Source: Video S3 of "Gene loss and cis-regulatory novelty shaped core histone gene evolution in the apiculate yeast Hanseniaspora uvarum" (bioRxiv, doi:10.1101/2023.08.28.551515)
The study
The authors compare how core histone genes are regulated across budding yeasts, and use live imaging of genetically modified H. uvarum, a bipolar budding yeast, to follow its cell cycle and histone levels.

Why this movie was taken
To follow cells after a block of DNA replication is lifted. Cells were arrested in early S phase with hydroxyurea (300 mM in the methods; 45 min in the caption, 60 min elsewhere), washed, put in fresh SC medium and fixed to the chamber surface. Tagged and untagged cells were mixed in equal proportion. Green is histone H2A fused to mNeonGreen at its native locus, which marks the nucleus; untagged cells carry no fluorophore. Grey is the transmitted-light image (phase contrast according to the paper). Single panel, one field, 30 °C, one image every 5 min; the printed clock (HH:MM:SS) runs from 00:00:00 to 06:40:00. Scale bar 25 µm. The exact excitation channel is not clear.

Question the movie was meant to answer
After release from hydroxyurea, how do the cells grow and divide, and what happens to the H2A signal in single cells over time?

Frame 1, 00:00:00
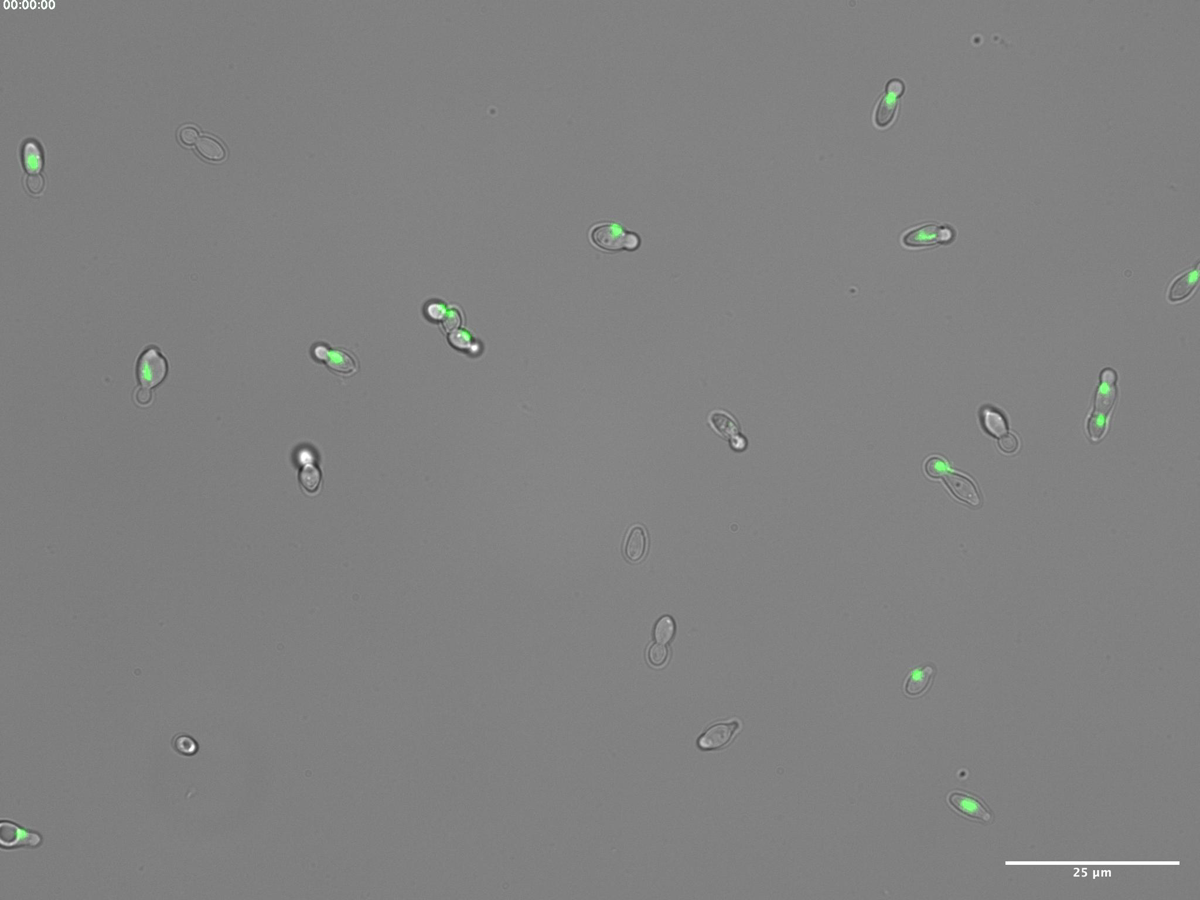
Each lemon-shaped H. uvarum cell buds from one of its two poles, copies its DNA while the bud grows, then sends one nucleus into each half. New DNA needs new histones, so H2A-mNeonGreen reports both where the chromatin is and how much tagged H2A a nucleus holds. Hydroxyurea starves replication of dNTPs by inhibiting ribonucleotide reductase. In S. cerevisiae the resulting checkpoint blocks mitosis and represses core histone genes (PMC8551654), while buds can keep growing. Washing the drug out tests how this yeast resumes replication and division, and whether H2A rises along with them.

The cells now look mostly like a population held before nuclear division: most carry a bud, and most tagged cells have one compact H2A mass, still in the mother and often close to the bud neck. The population is not uniform. A few cells have little or no bud. Two attached groups each hold two separate nuclei, one a pair with a bud on one partner and the other a short chain budded at both ends, so both probably divided their nuclei before the block without the cells separating. In another cell the H2A mass lies in the rounded bud with a tail toward the neck, suggesting a nucleus moving through it. Untagged cells are budded too, so the arrest shape does not depend on the tag.

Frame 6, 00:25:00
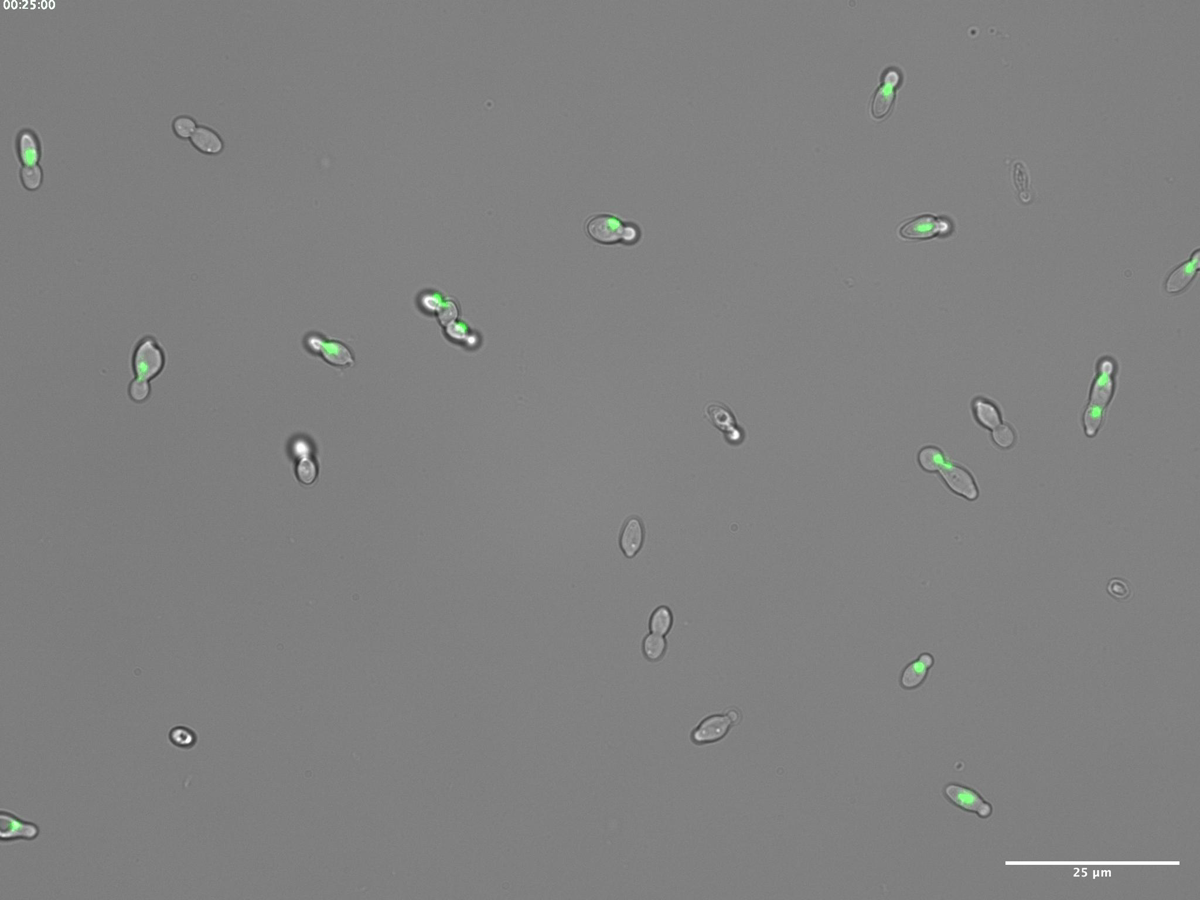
The cells are growing while their nuclei remain undivided, as expected if they are still finishing replication or have not yet cleared the checkpoint. Several buds enlarge, tagged and untagged alike. A tagged cell that had only a pointed pole, and an untagged neighbour, now each carry a small round bud. Bud growth alone does not prove that replication has restarted, since hydroxyurea does not stop it in S. cerevisiae.

Nuclei are also being positioned for division. In one large mother, the H2A mass moves over the 25 minutes from mid-cell to the bud neck and tapers into it, probably pulled by cytoplasmic microtubules and their motors. The nucleus seen mostly in its bud did not divide: it has shifted back and now lies at the neck, so the earlier tail probably reflected back-and-forth movement rather than one-way transit.

No single H2A mass has clearly split in two, and H2A brightness shows no consistent rise.

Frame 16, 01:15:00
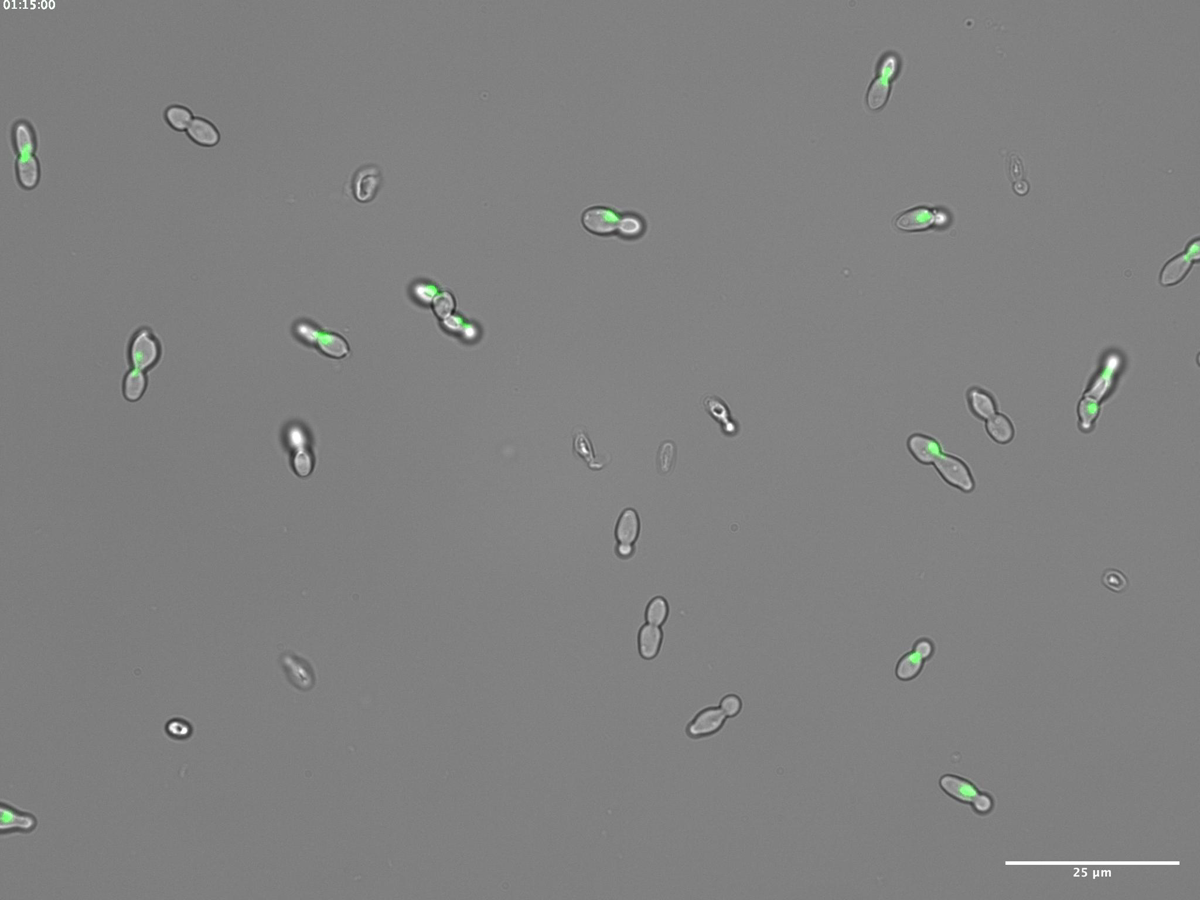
The cells keep growing but still hold their nuclei undivided, so 75 minutes after release mitosis lags well behind budding. Several buds now approach their mothers in size. A previously unbudded untagged cell has started a bud, and a small untagged bud has swollen, so growth does not depend on the tag.

In many tagged cells the H2A mass has moved up to the neck. In some it narrows through it with chromatin on both sides, including one whose nucleus remains threaded between bud and mother. This is probably a nucleus held by microtubule forces in a narrow opening rather than anaphase, because no clear pair of masses follows. Replication may be incomplete or the checkpoint still active; the movie cannot distinguish these.

The pair that began with two nuclei now shows a boundary between the partners, and the second partner has budded at its outer pole. This supports an earlier division, with both starting new cycles while still attached.

H2A shows no consistent rise, which gives no sign of a histone surge but does not measure synthesis.

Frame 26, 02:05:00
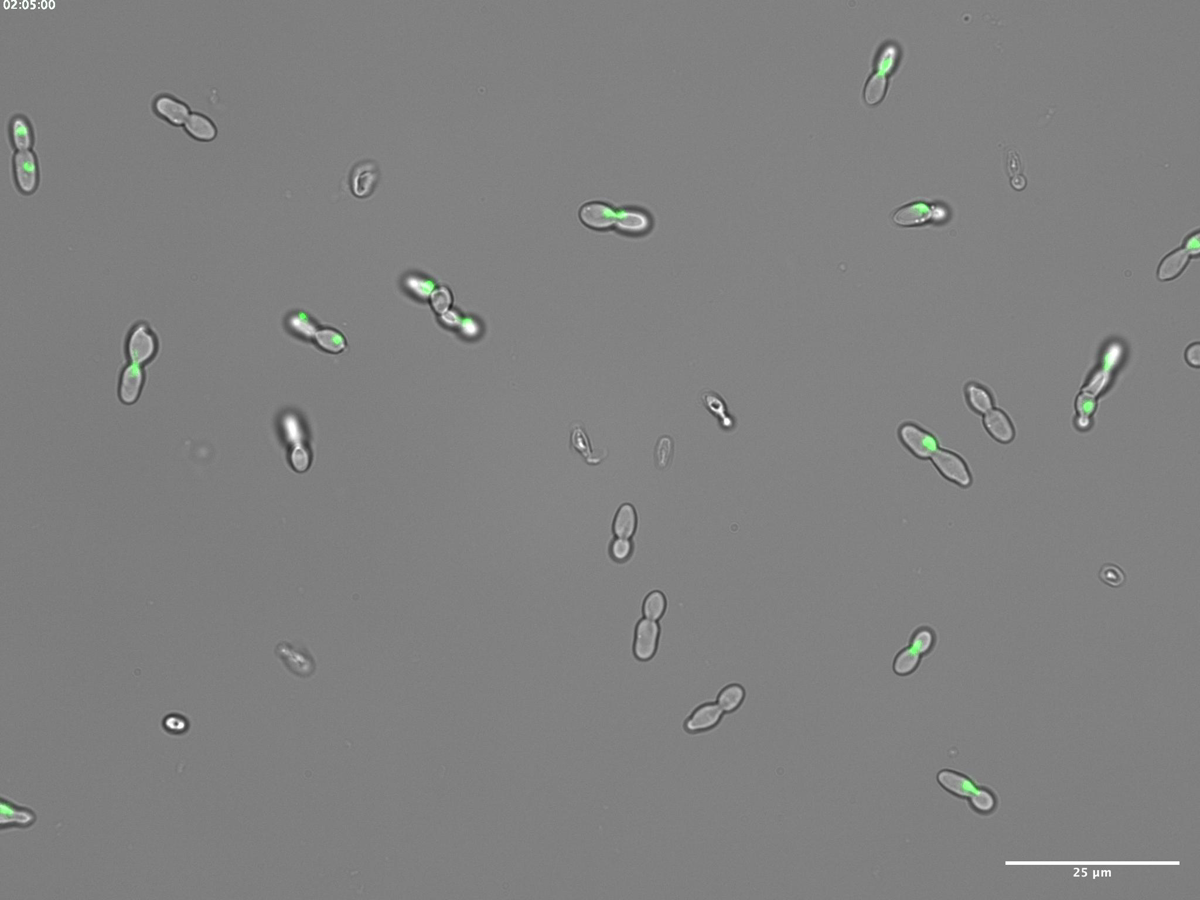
The first cells have now escaped the arrest and divided their nuclei, so for them the block was reversible. In one tagged cell, the H2A mass stretched through the neck at about 01:25 and was two masses by 01:40, which then moved toward opposite ends of mother and bud. A second cell held its nucleus astride the neck until 01:55, then had one compact mass in each half by 02:05. The long wait and abrupt split suggest a switch: once replication is complete and the checkpoint clears, cohesin is probably cleaved and the spindle elongates. The second cell also supports the earlier reading that a nucleus threaded through the neck can be waiting, not in anaphase.

Most other tagged cells still lag. Several more nuclei have moved into the neck, and the large mother's nucleus now spans it as an hourglass without splitting. Tagged and untagged buds keep growing. The sister nuclei share the existing H2A, and no general rise in signal preceded division.

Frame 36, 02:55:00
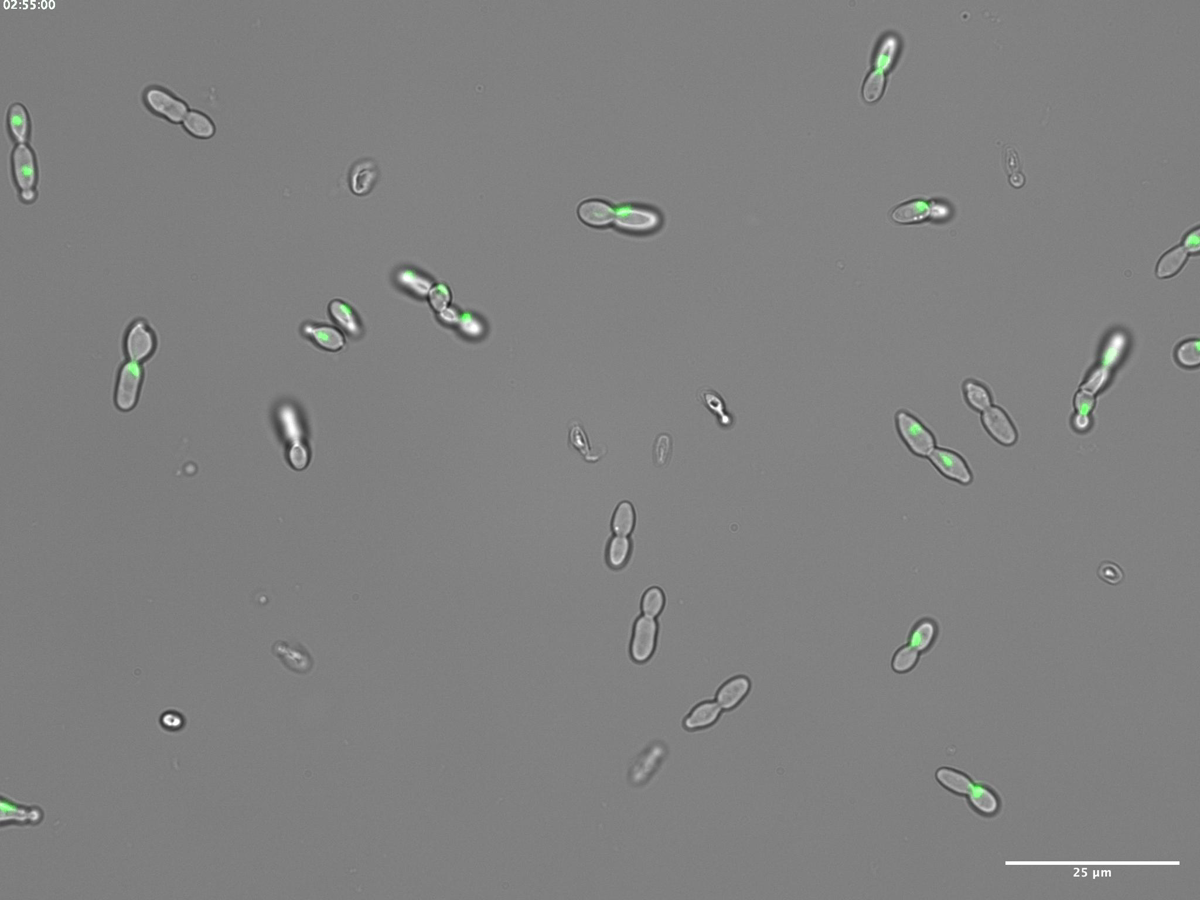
The cells that escaped the arrest first are now completing division and starting new cycles, so recovery goes beyond mitosis. One tagged pair pivots at its junction by 02:40 and comes apart into two single-nucleus cells by 02:55, and one of these carries a small knob, probably a new bud. The other early pair stays attached, yet one partner begins a bud at its outer pole around 02:40. Cell separation is therefore not required for the next budding, probably because G1 cyclin-CDK activity restarts growth before the septum is fully digested.

More nuclei are dividing too. In the large, long-necked tagged cell, one mass near the neck at 02:15 is two by 02:20, again an abrupt split. In the chain budded at both ends, one nucleus slides through the neck well into its bud, and by about 02:55 one mass lies back in the mother and one in the bud, so this division appears to have begun inside the bud.

Other undivided nuclei make the same journey. In at least three cells, the H2A mass passes from the mother through the neck and settles on the bud side without splitting, leaving the mother almost empty of chromatin. Microtubule motors are probably pulling the whole nucleus across before anaphase. H2A still shows no general rise.

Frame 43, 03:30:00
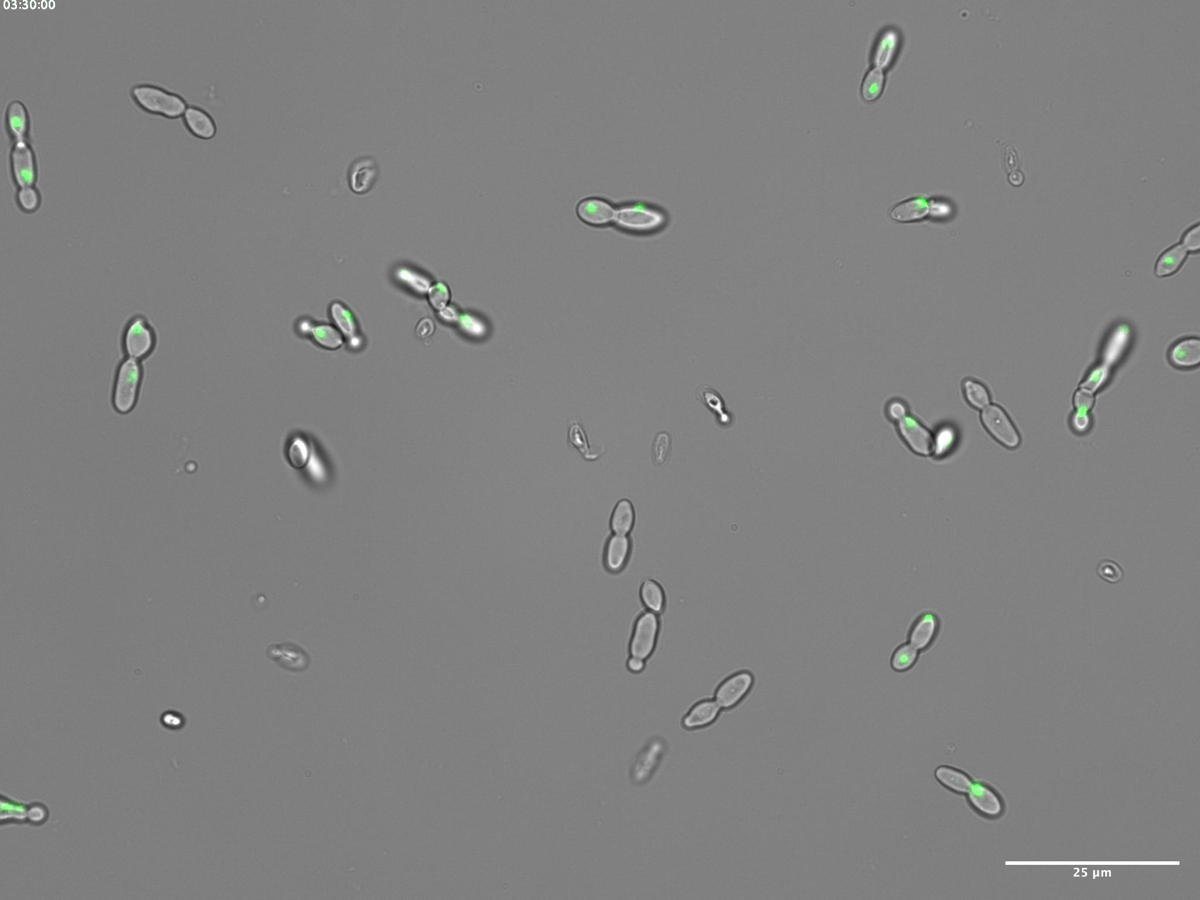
Nuclear division now spreads through the tagged population, with slower cells leaving the arrest at scattered times, as expected if each finishes replication independently. What holds the rest back is uncertain: the fast-evolving Hanseniaspora, a group that includes H. uvarum (PMC6974558), have lost the checkpoint genes RAD9, MEC3 and MRC1 (PMC6528967).

At least seven more cells divide: two by 03:00, one by 03:10, two by 03:15 and two at the field edge by 03:20. Several divide from an unusual place. Their single nucleus had already moved into the enlarged bud, so anaphase sends one half back to the mother. In one, H2A is stretched from the bud to the neck at 03:10 and a mass sits in the mother by 03:15. Others still hold one nucleus at the neck.

Cells that divided earlier advance into the next cycle. In a large binucleate pair, one partner swings out of plane at 03:00 without clearly separating, while the other buds from the pole opposite the old division site, as bipolar budding predicts; its nucleus then moves toward the new neck. Both separated sisters now carry buds, and an untagged mother starts a new one, so the tag is not needed for rebudding.

H2A shows no general rise; sister nuclei mainly partition the existing signal.

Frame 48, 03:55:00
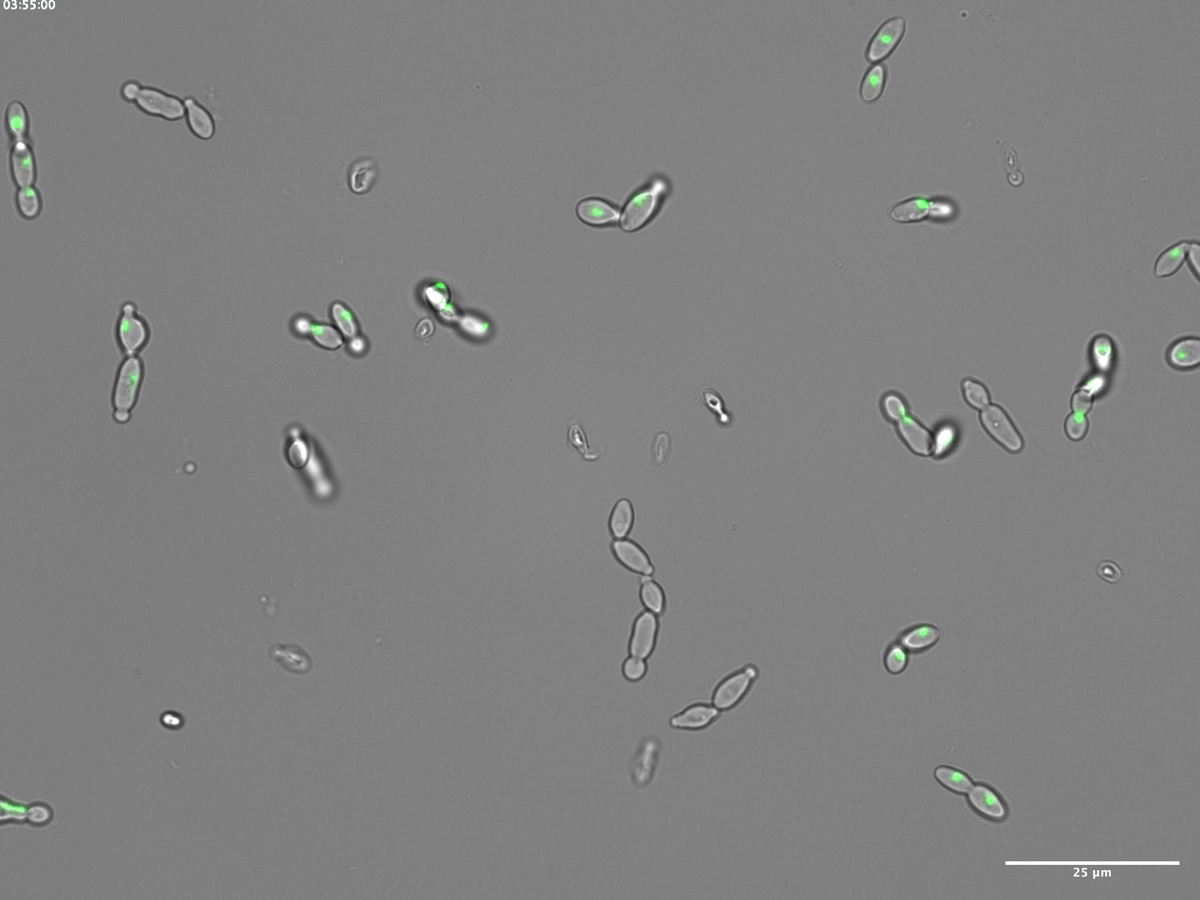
Most dividing cells are now moving from nuclear division into cell separation and the next cycle. Attached pairs suddenly hinge at the old division site: one tagged pair at 03:35, an untagged pair at 03:45 and another tagged pair at 03:50. Each swings within about one frame yet stays touching. Probably septum hydrolases weaken the shared wall until turgor snaps one side open, leaving a residual bridge.

New buds emerge at poles opposite the old junctions, on both partners formed by the large mother and on untagged mothers, so rebudding again precedes full separation. In the early-escaping pair, the former bud, which rebudded around 02:40, now shows separate H2A masses in itself and its enlarged new bud. This is probably a second mitosis about 75 minutes after budding, close to the pace of unarrested cells, which take roughly an hour from bud to split when imaged at the same interval. Its partner, the original mother, is still undivided.

A late cell still holding its nucleus at the neck at 03:40 has one mass in each half by 03:45; another tagged cell remains undivided. In the early pair, each sister nucleus brightened by about half between 02:00 and this second division, so these cells do add H2A between divisions, gradually rather than in a burst. The split then halves the signal again.

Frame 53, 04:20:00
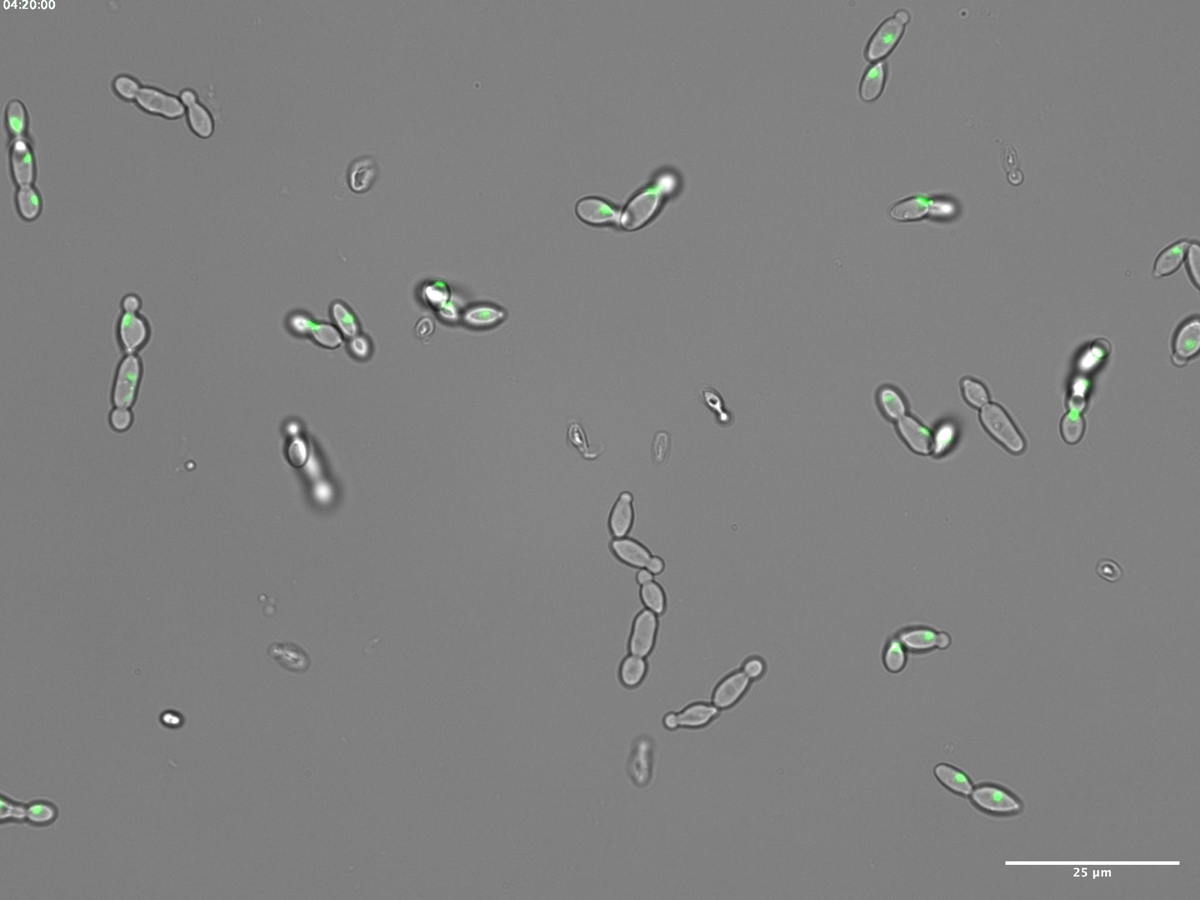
The population is now well into its second cycle, and some cells are already dividing their nuclei again. In the large tagged cell whose partner swung out of plane, a nucleus held at the new neck splits by 04:05, and its halves then move toward opposite ends of mother and bud, consistent with spindle elongation. A cell cut by the field edge, whose elongated H2A mass had been pointing into its bud, has masses on both sides of the neck by 04:15; this is probably its first division since release. Other nuclei move up to new necks without splitting, and the chain that began as a binucleate pair still holds one there.

New buds appear on several tagged cells and grow in untagged ones. Pole choice is less strict than I implied: two middle cells of the untagged chain push buds past each other where they touch, and a hinged untagged partner buds beside its junction. Growth machinery can probably use either pole once the wall there has loosened.

Two more tagged pairs pivot by 04:20. The typical nucleus now carries somewhat under 60% of the H2A signal it had at 00:00. Each division halves the signal and the regain between divisions is only partial, so the nuclei are being diluted.

